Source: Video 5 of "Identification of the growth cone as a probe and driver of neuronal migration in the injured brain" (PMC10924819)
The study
The authors examine the tip of the leading process, the long front extension of migrating neurons, in culture and in the neonatal mouse cortex after a freezing injury, and test how the surrounding matrix affects it.

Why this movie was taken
To follow neurons live in injured tissue, after work in culture and on fixed brains. Dcx-EGFP mice, whose migrating neurons carry EGFP (green), had the cortex cryoinjured at postnatal day 2; living slices 220 µm thick were cut about 6 days later (the matching figure says day 8). No implant is mentioned for this movie. Confocal z-sections are merged into one view. Left: overview labelled Injury, CC (corpus callosum) and V-SVZ (ventricular-subventricular zone, where new neurons are produced), scale bar 100 µm. Right: enlargements of the boxes Crop1 and Crop2, without scale bars. The clock, apparently h:min:s, runs from 00:00:00 to 02:27:00 in the usable frames; the methods give 3–8 min between images.

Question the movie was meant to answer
How do the labelled neurons and their leading processes behave over time in injured brain tissue?

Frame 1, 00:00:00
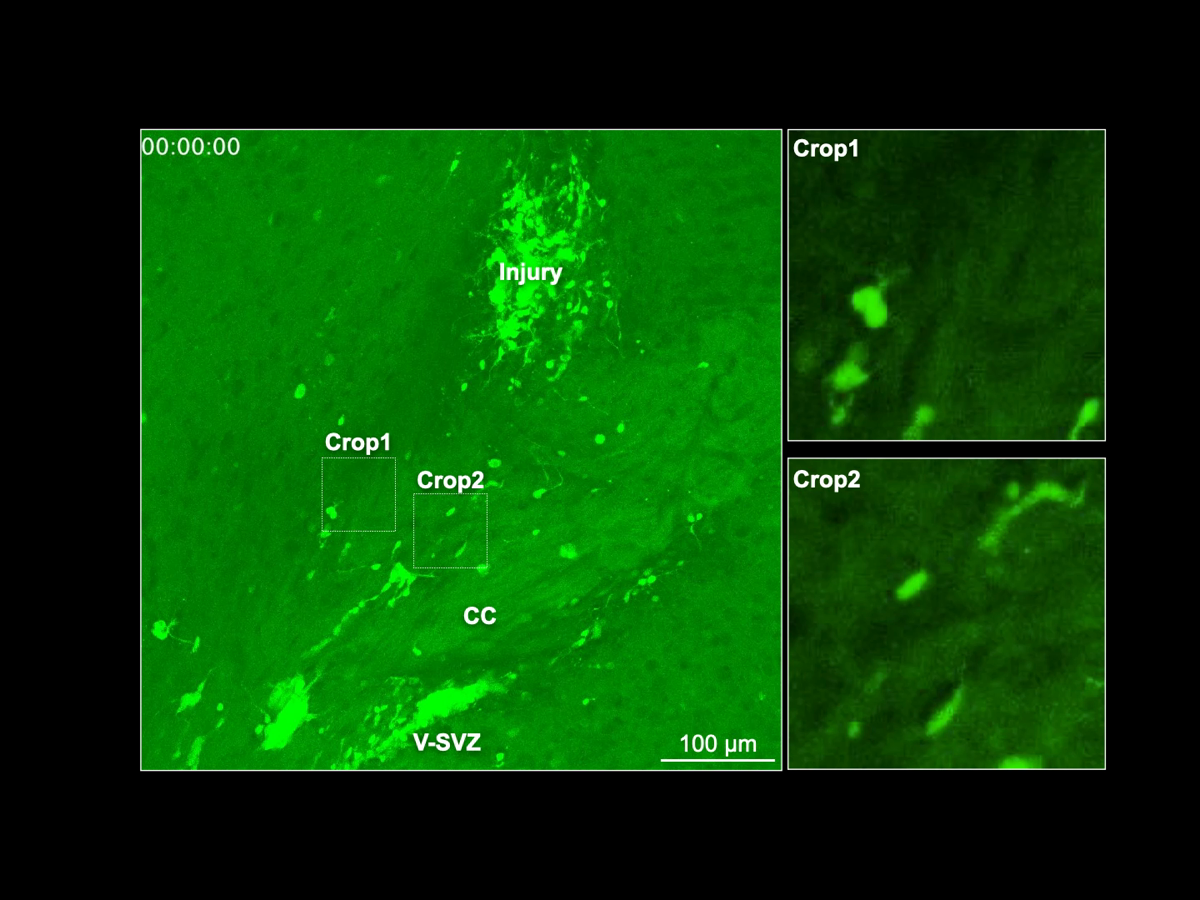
Newborn neurons made in the V-SVZ express doublecortin, a microtubule-associated protein of immature migrating neurons, so Dcx-EGFP picks them out from mature tissue. Such a neuron normally moves in steps: its leading process extends and explores, then microtubules and actomyosin bring the nucleus and soma forward. Most V-SVZ neurons travel to the olfactory bulb, but in other injury studies some divert toward damaged cortex, often along blood vessels or radial glial fibres. Scar matrix, including chondroitin sulphate proteoglycans, can hinder growing axon tips; this study asks whether leading-process tips are similarly sensitive and whether that limits migration.

About six days after cryoinjury, labelled cells pack the V-SVZ, file as a chain into the corpus callosum, lie scattered beyond it, and crowd the lesion. This distribution fits recruitment from the V-SVZ, though one frame cannot show direction or where the lesion cells came from. Cells between the two sites differ in form. In Crop1, a compact soma carries only a short, faint, apparently branched process. In Crop2, one spindle-shaped cell has a thin process pointing roughly lesionward, and a long, curved profile ends in a fine fork, probably an exploring tip. Whether these cells are advancing, pausing or stalled awaits later frames.

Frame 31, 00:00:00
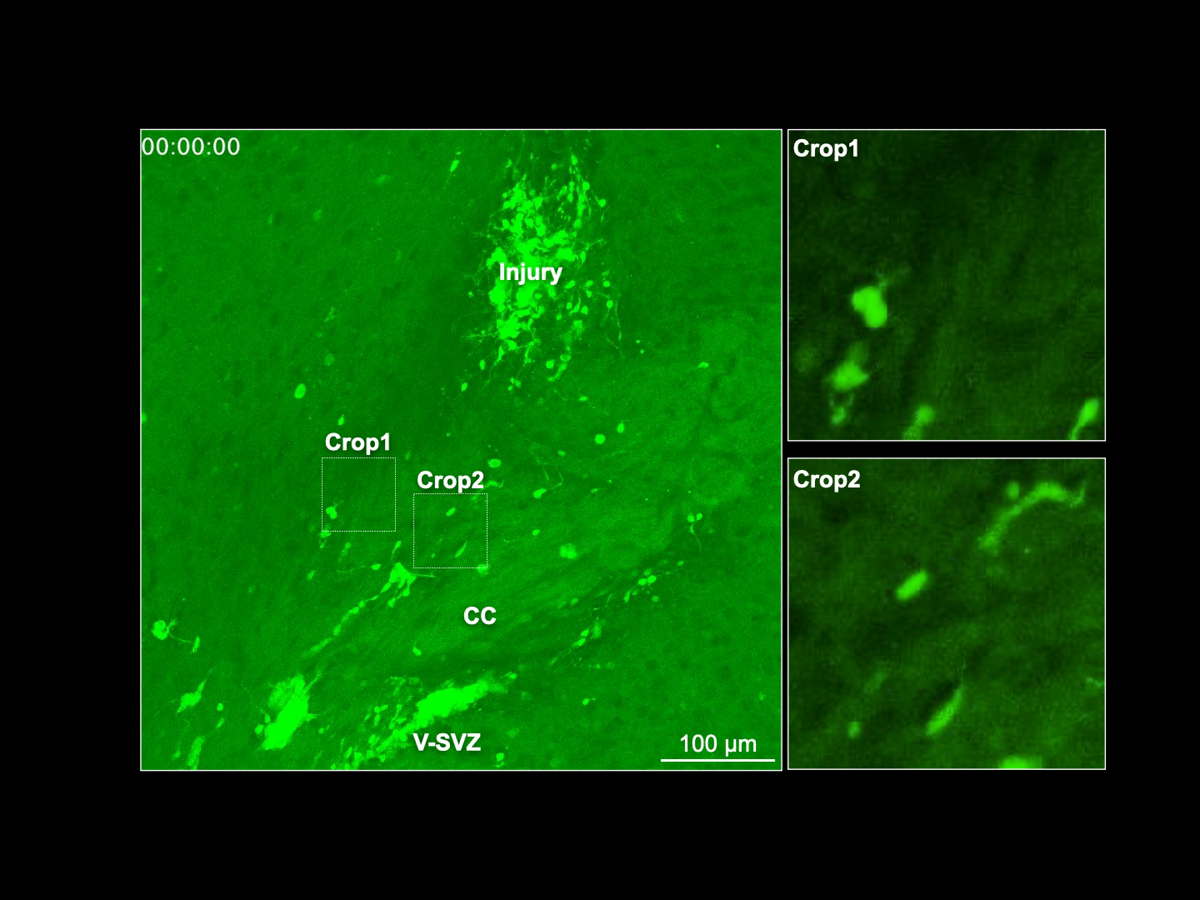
No biological time has passed: the clock still reads 00:00:00, and the somata, the short process in Crop1 and the forked profile in Crop2 are all unchanged. This is the opening time point held on screen, so the neurons' stillness here cannot be read as pausing or as stalling in the injured tissue.

It remains the baseline for judging what follows. If a cell is migrating, its leading process should extend or redirect and its soma should then shift toward it. If a cell is stalled, its process may keep exploring, branch or withdraw while the soma stays in place. With several minutes between images, the fastest tip movements, probably including individual filopodia, would be missed, but soma steps should be captured.

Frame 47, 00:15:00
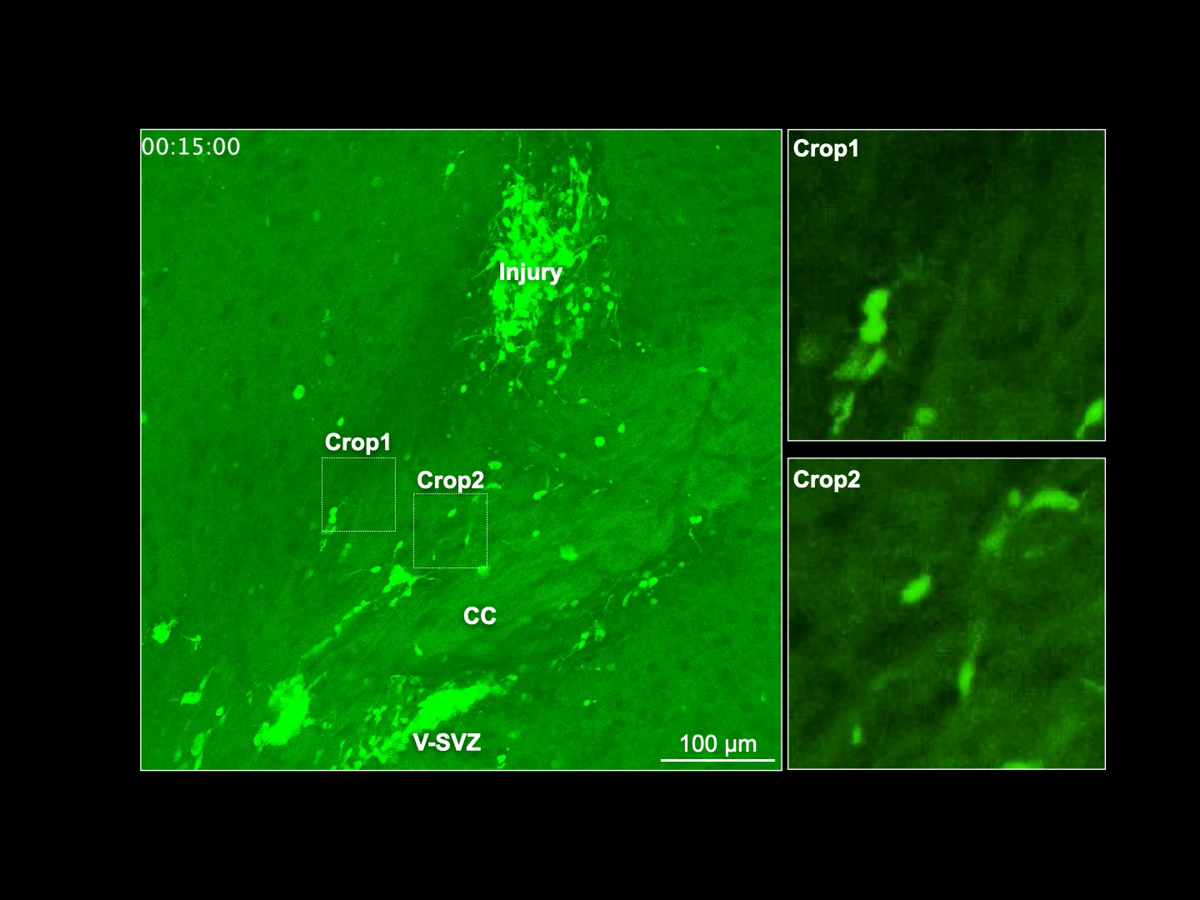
The spindle-shaped neuron in Crop2 has taken a step, in the order expected of migration: its thin leading process lengthens roughly toward the lesion to nearly 20 µm by 9 min, then its soma moves forward, mainly between 9 and 15 min, about 13 µm overall. Known mechanisms suggest that the extended process gained a hold before microtubule motors and actomyosin brought up the nucleus. So this cell at least was not stalled.

Its neighbours differ. The nearby oval cell stays in place without a visible process. The long curved profile loses its fine fork and becomes blunt, consistent with its tip withdrawing, while its signal separates into a bright distal part and a fainter tail; two overlapping cells remain possible.

In Crop1, the compact soma stretches into two lobes, perhaps two overlapping cells or one squeezing before a step. Ahead of it a faint, splayed, growth-cone-like tip has already advanced about 6-7 µm, so the front moves before the body. The cell behind extends toward it. Motility is asynchronous. The lesion cluster itself shows no clear redistribution, although fine processes project outward from one flank.

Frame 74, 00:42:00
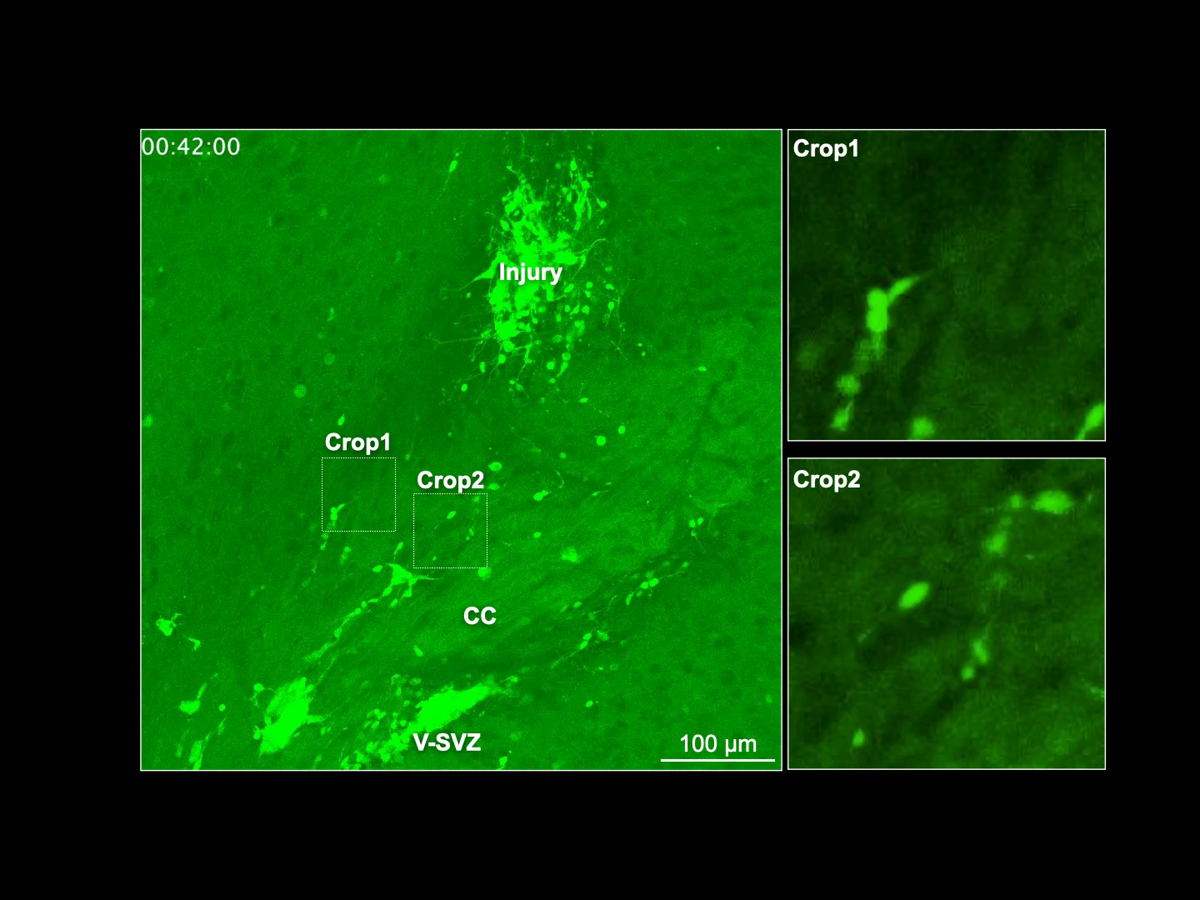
In Crop1, the lead neuron is building its leading process before moving its body. The process fills with cytoplasm from about 30 min, and by 42 min its base is a thick, tapered extension of roughly 13 µm pointing obliquely lesionward, while the two-lobed mass hardly advances. Beyond it a much fainter process ends in a spread tip, which advances about another 13 µm. The growing process is probably supported by microtubules extending into it and by actin at its tip, with nuclear movement still to come. The lobes neither separate nor round up, which makes division less likely. Behind, one cell stretches forward and fades against the lobed mass, while another elongates and then shortens.

In Crop2, the spindle-shaped neuron's front body advances about 6-7 µm, mostly by 24 min, and leaves a small rear piece, perhaps a constricted soma or trailing process; its leading process has faded. The curved profile's distal body becomes compact with little net advance, and the oval cell stays put.

At one flank of the lesion, two processes with splayed tips grow outward, away from the crowded cells, the more superficial one by roughly 25 µm. Not all exploration is therefore aimed at the injury.

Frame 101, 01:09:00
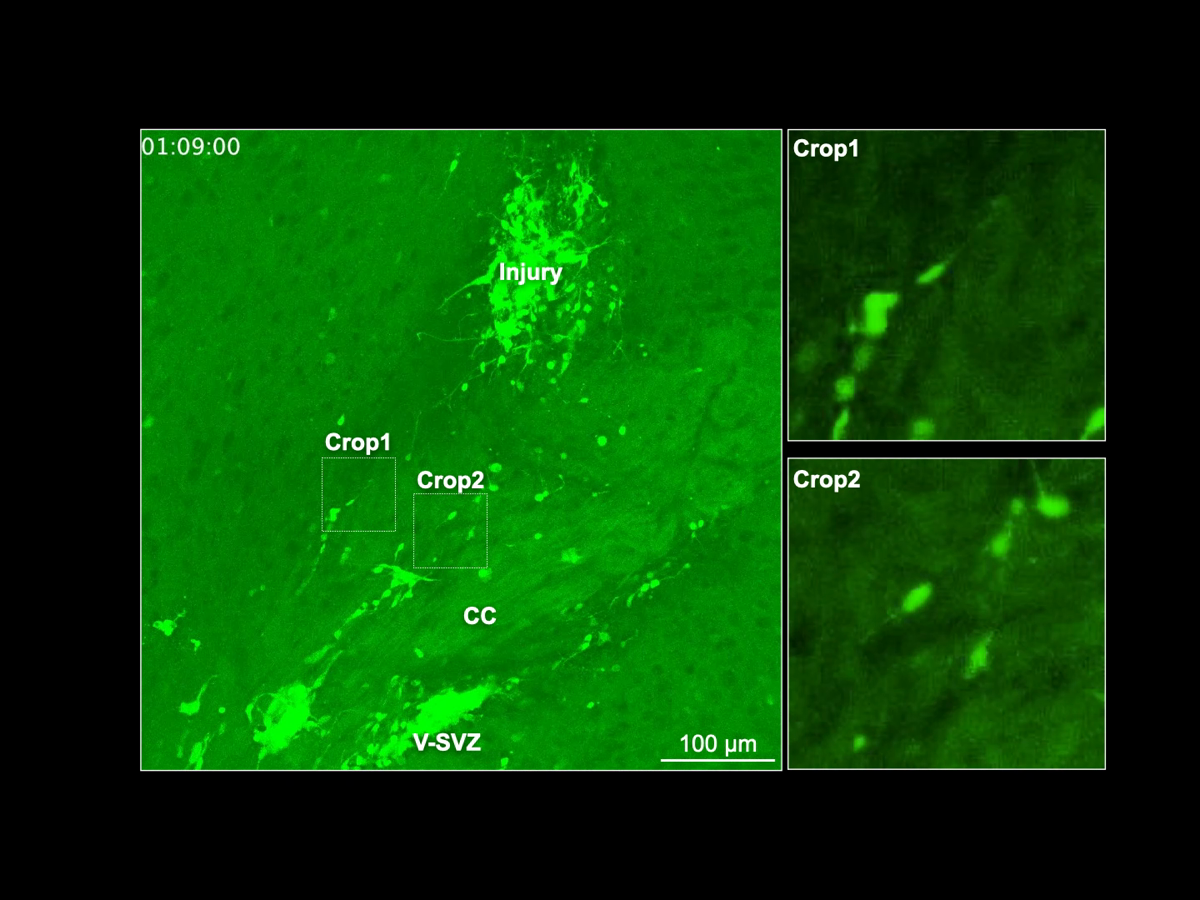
In Crop1, the lead neuron's front runs ahead while its body waits. The thick base of its leading process becomes a swelling about 8 µm long and 3 µm wide, slimmer than the somata, which draws away from the lobed mass; the neck joining them thins by 51 min and is no longer visible by 57 min. The swelling moves about 9 µm, but the growth-cone-like tip advances about 18 µm and ends up roughly 26 µm ahead of it. The shared line and continuous front process fit one neuron with a cytoplasmic swelling, although a slender separate cell is not excluded. The lobed mass then pushes out a blunt protrusion in the same direction, probably the soma starting to follow.

In Crop2, the curved profile's distal body rounds up and by 01:06 sends a fine process at a new angle, more toward the lesion, which suggests redirection. The oval cell's soma stays put, but from about 00:50 it extends a thread-like process of roughly 15 µm away from the lesion. The spindle-shaped neuron's rear piece merges with its front body, consistent with rear contraction, with little advance.

At the lesion flank, the deeper outward process lengthens further, while the superficial one turns from straight outward toward the callosum.

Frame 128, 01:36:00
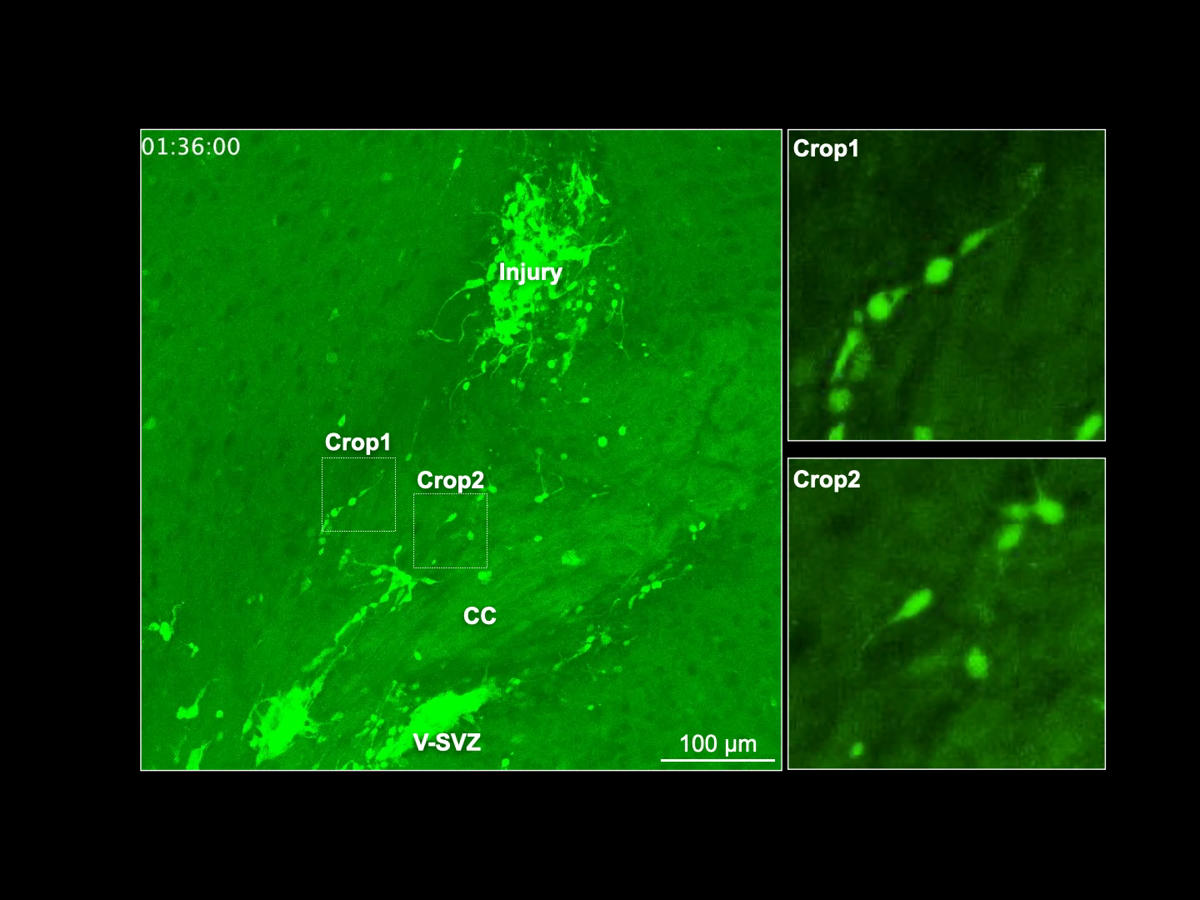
In Crop1, the lead neuron completes a saltatory step and begins preparing another. Its soma leaves the compact mass by 01:12 and moves about 15 µm lesionward by 01:18, merging with the swelling ahead, then pauses. From 01:27 a new swelling emerges in front, lying about 12 µm ahead by 01:36, while the faint, growth-cone-like tip advances about 14 µm. In other migrating neurons from this zone, such swellings hold the centrosome and Golgi, and myosin II behind the nucleus works with dynein at the centrosome to bring it forward (PMC3062553). The lobed mass evidently included a follower, whose soma stays behind with a short forward process, while a cell farther back elongates.

In Crop2, the oval cell's process away from the lesion becomes more distinct without soma movement, suggesting anchorage or reorientation. The neuron that stepped early grows a sideways process from about 01:15, still present at 01:36 although its base is faint. The curved profile's rear body creeps about 4-5 µm lesionward.

Somata also leave two crowded groups. At the lesion flank, the neuron with the superficial outward process moves its soma out of the cluster by 01:30. At the callosal chain's end, a soma slides out along its process from about 01:24.

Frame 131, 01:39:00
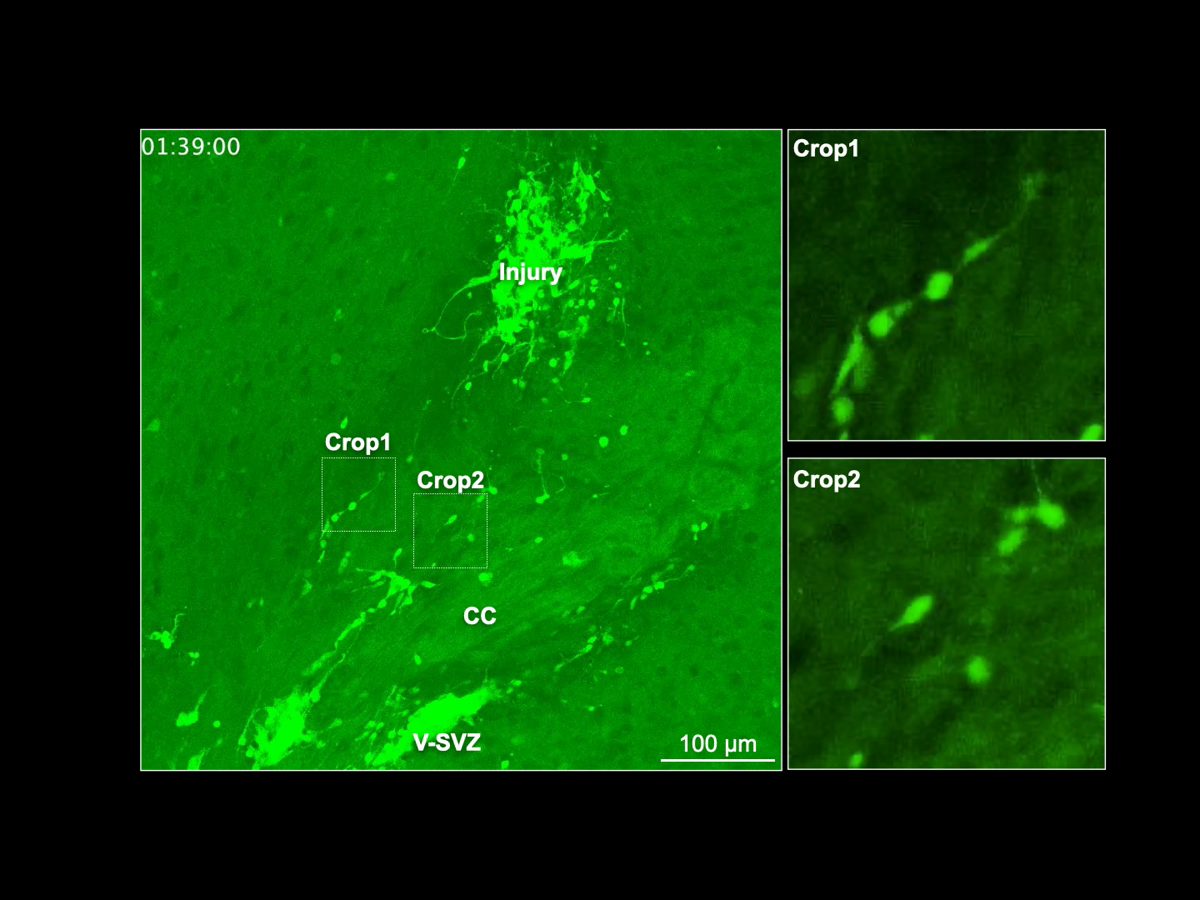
The lead neuron in Crop1 is still between steps: its front swelling stays about 13 µm ahead of the soma and its growth-cone-like tip holds its reach, so the nucleus has not yet followed over these 3 min. The apparent backward movement of about 3 µm is shared by the surrounding tissue texture, so it reflects slice drift rather than retreat. A fine link between soma and swelling supports a leading-process swelling over a separate neuron. Any nuclear pulling force is probably still building or held in check.

The follower keeps its spacing behind the lead soma. The elongated cell behind it tapers toward the follower, with no clear advance.

In Crop2, the oval cell's process pointing away from the lesion is faint along its shaft, but a small bulb now lies about 26 µm from the soma, so it has probably extended rather than withdrawn. The early stepping neuron keeps its sideways process, and the redirected neuron keeps its fine process without a resolvable soma step. Here, a maintained leading process is not sufficient for immediate soma movement.

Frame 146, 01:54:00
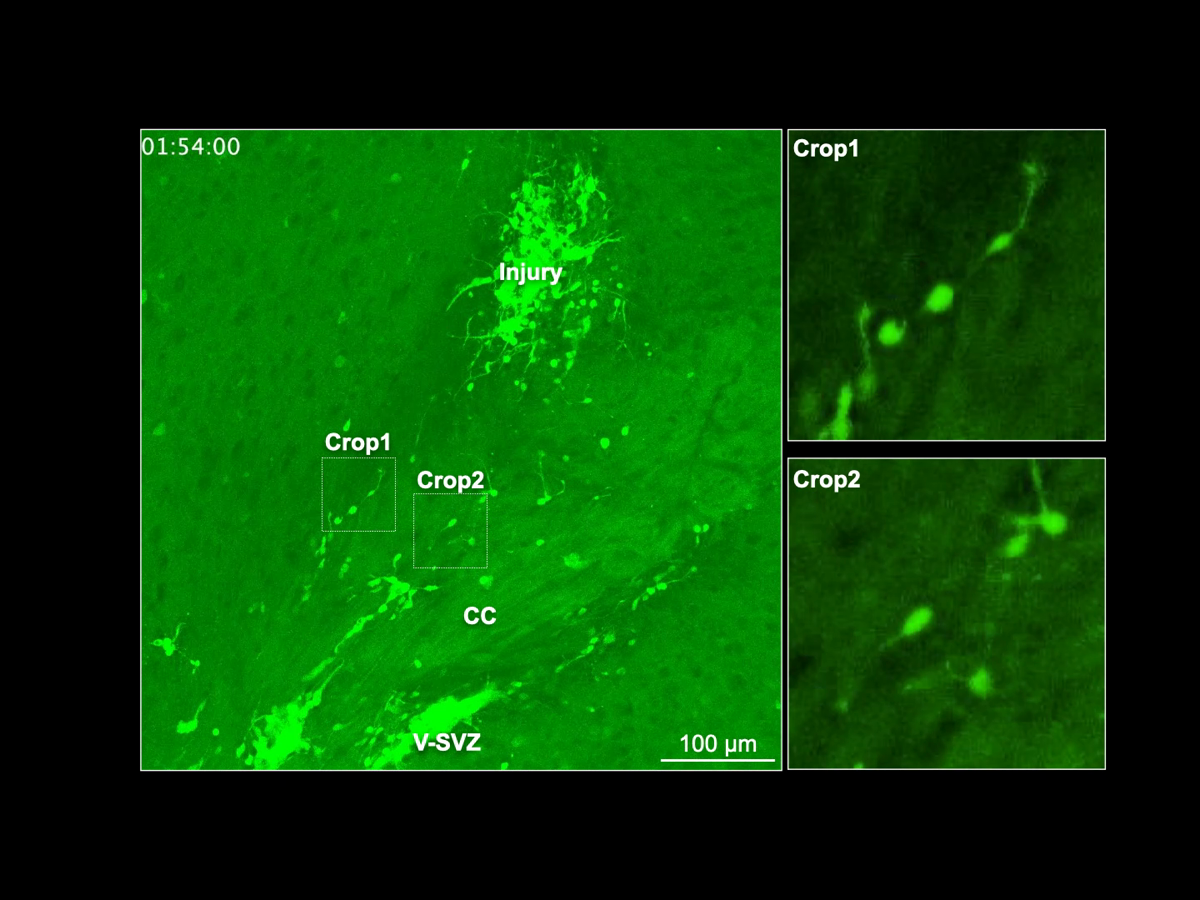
In Crop1, the lead neuron is lengthening its front without moving its nucleus. After allowing for slice drift, its swelling moves roughly 8 µm forward and its growth-cone-like tip about 9 µm, while the soma holds; the soma-swelling gap widens to about 22 µm. The process between swelling and tip becomes stouter, probably through microtubule and membrane delivery. Their parallel advance fits one leading process, but the faint link to the soma leaves a separate neuron possible.

The follower's short process thins into a bridge reaching the lead soma by 01:51, then is largely gone by 01:54 as its body rounds, suggesting brief contact and withdrawal. The elongated profile behind proves to be two cells: a bright one shortens backward, while its fainter neighbour extends a slender process.

In Crop2, the redirected neuron's process thickens without a soma step. The oval cell's process advances to about 30 µm from its soma, still pointing away from the lesion, and the early stepping neuron keeps its sideways process.

At the lesion flank, the deeper outward process has lost its visible link to the lesion, and by 01:54 its distal stretch, which had formed a loop with the superficial process, is gone. The superficial process also begins to shorten, so both appear to withdraw, although focus loss could contribute.

